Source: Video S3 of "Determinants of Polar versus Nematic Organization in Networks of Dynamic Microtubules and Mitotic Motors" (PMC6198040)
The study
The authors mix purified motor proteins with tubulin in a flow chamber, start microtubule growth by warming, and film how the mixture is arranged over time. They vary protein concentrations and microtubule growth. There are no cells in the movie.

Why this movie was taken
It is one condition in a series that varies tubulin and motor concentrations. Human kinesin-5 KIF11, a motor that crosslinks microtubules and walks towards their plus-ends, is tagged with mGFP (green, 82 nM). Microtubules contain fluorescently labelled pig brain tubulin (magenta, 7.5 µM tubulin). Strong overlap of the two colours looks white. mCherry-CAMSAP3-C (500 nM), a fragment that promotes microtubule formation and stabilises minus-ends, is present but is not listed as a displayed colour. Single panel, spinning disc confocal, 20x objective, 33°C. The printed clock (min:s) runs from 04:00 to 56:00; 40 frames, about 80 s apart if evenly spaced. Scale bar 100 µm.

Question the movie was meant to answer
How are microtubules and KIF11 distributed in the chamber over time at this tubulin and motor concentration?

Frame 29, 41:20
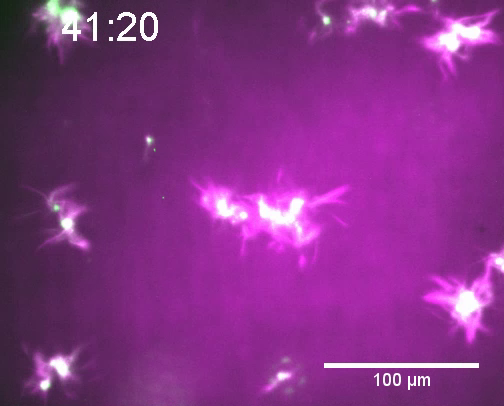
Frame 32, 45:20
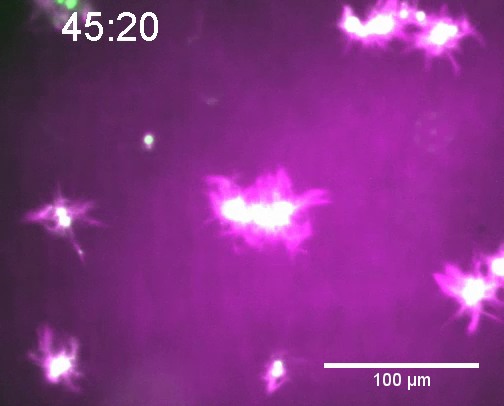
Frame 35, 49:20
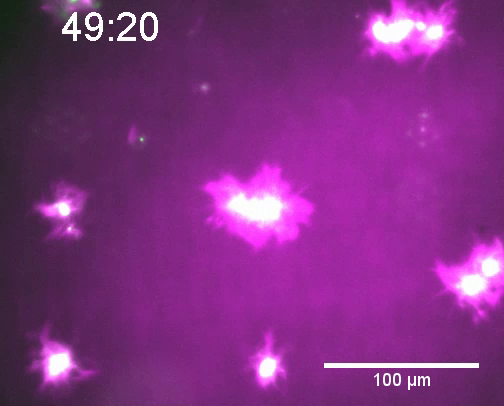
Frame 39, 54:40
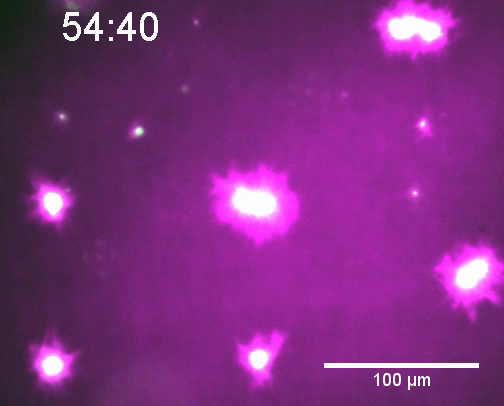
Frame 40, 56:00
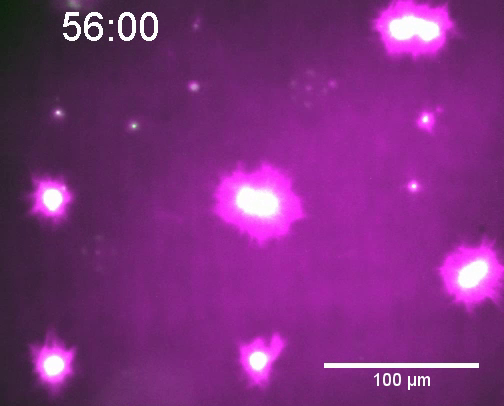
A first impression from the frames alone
Clusters of different length shrink by similar fractions, so closing speed scales with length. Seen, using the distances in the notes: from 45:20 to 49:20 the central core shortens from about 49 to 36 µm, the upper-right chain from 58 to 35 µm and the lower-right pair from 23 to 17 µm. These are fractional losses of about 25–40%, although absolute speeds differ several-fold. A constant motor speed acting on one overlap would give similar speeds regardless of length. Length-proportional closing is what many sliding units in series, or a uniformly contracting active gel, would produce. It could also explain rates above reported kinesin-5 sliding speeds. Only three clusters, and saturation affects the edges.

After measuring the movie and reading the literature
Longer chains of motor-bound asters close faster
In one movie, the ends of two long rows of star-shaped microtubule clumps gathered by the motor KIF11 drew together two to three times faster than one short pair, at similar fractional rates, a behaviour already published for related lab-made motor networks and whose cause this movie cannot settle.

KIF11 gathers growing microtubules into asters, some of which link into chains and pull together. The reader claimed that clusters of different length lose similar fractions of it.

The tests that went against this come first. Measured by core length in the quoted window, the losses are 24%, 39% and 15%, not alike, and the smallest cluster is cut by the image edge. Across joined pairs of foci, the length trend is not significant once the two late long chains are removed (n=36, p=0.11) or before frame 24 (n=27, p=0.22). Almost all landmarks, 60 of 64, lie on saturated pixels.

In its narrower form the observation stands. By distance between foci, 3 of 3 clusters close at about 0.11-0.12 per minute, although end-to-end speeds run from 1.8 to 5.8 µm/min. In matched windows the fractional rates differ by up to about 25%, while speeds differ up to threefold. Re-picking landmarks at other smoothings barely changes the two long chains; in red the lower-right rate falls to 0.082. With all chains included, 27 of 28 joined pairs over 20 µm apart close, and the trend over 55 pairs is rho -0.54. Unjoined pairs show almost none, and unlinked clusters do not converge.

The mechanism is untested. Gaps adding in series is my narrow favourite: 7 of 8 gaps close at 21-37 nm/s, near KIF11's gliding speed of about 36 nm/s, while chains reach 66-96 nm/s. The upper-right chain also closes at near-constant speed. But 4 of 7 distance series fit an exponential better, as a uniform gel would give; gap speeds vary no less than gap strains (CV 0.34 against 0.29); and counting intermediate foci did not help. Separating the two needs unsaturated images and bleached stripes. The movie does exclude one overlap at one speed for all three clusters.

The source paper gives snapshots and a phase diagram for this condition; I found no contraction kinetics. No other opened movie has comparable chains: mmc3 shows no trend but relaxes, the HSET movie is nematic, and the simulation was only viewed.

The relation is already in print. PMC10014072 reports merger speed rising with separation and proposes units in series; PMC11383436 measures v = -alpha r at 0.12 per minute. What remains is a small case with human kinesin-5 and growing microtubules, resting on two chains and one pair in one movie.

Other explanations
(a) Uniformly contracting active gel with fixed strain rate, about 35%. For: 3 clusters at about 0.11/min, 4 upper-right gaps alike, and 4 of 7 series fit an exponential better. Against: upper-right strain rate rises from 0.07 to about 0.14/min as it shortens, and centre gaps differ twofold.
(b) Saturation and core growth, about 10% as the main cause. For: 60 of 64 landmarks saturated; threshold lengths have a floor. Against: end-to-end speeds hold across smoothing and channel (5.6-5.9 and 3.8-4.2 µm/min); individual gaps are less secure.
(c) Selection of clusters that merge, tracking bias at short range and chance from two large chains, about 8%. For: trend not significant without those chains. Against: unbridged pairs show none in the same tracker.
(d) One overlap at constant motor speed in every cluster, about 2%. Against: 1.8 to 5.8 µm/min; 96 nm/s exceeds twice the gliding speed.
Bulk drift or flow is made unlikely by stable distances between unlinked clusters.

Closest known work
PMC10014072 (passages opened), eLife 2023: nearest. Light-controlled kinesin asters; maximum merger speed rises with separation, speed rises linearly from the centre, explained as contractile units in series, slope set by motor speed; it credits Ross et al. 2019. Same relation and explanation. Different: engineered motors, light-imposed links.
PMC11383436 (passages opened): v = -alpha r, alpha 0.002/s (0.12/min), distance falling roughly linearly in time.
PMC4764591 (passages opened): extract microtubule networks; exponential contraction, but timescale depends on width, unlike a fixed fractional rate.
PMC5007339 (passages opened): telescopic actomyosin contraction.
Left as new: only the system, human KIF11 with growing microtubules and spontaneously formed chains. Torisawa et al. 2016 (kinesin-5 contractile networks), cited by the source, was not found in my searches and could reduce even this.

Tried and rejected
Threshold core length as main measure: saturated cores set a floor. Pair analysis without a valley requirement: short bins filled by spurious peaks in saturated cores and showed no closing below 20 µm; replaced by a check. Exponential-only time course: fails for upper-right ends. Intermediate foci as predictor: wrong sign. Equal gap speeds: not better than equal gap strains. Red-channel landmarks: 45 of 64 matched, lower-right strain falls to 0.082/min. Early frames alone: no significant trend. Global convergence: not seen.

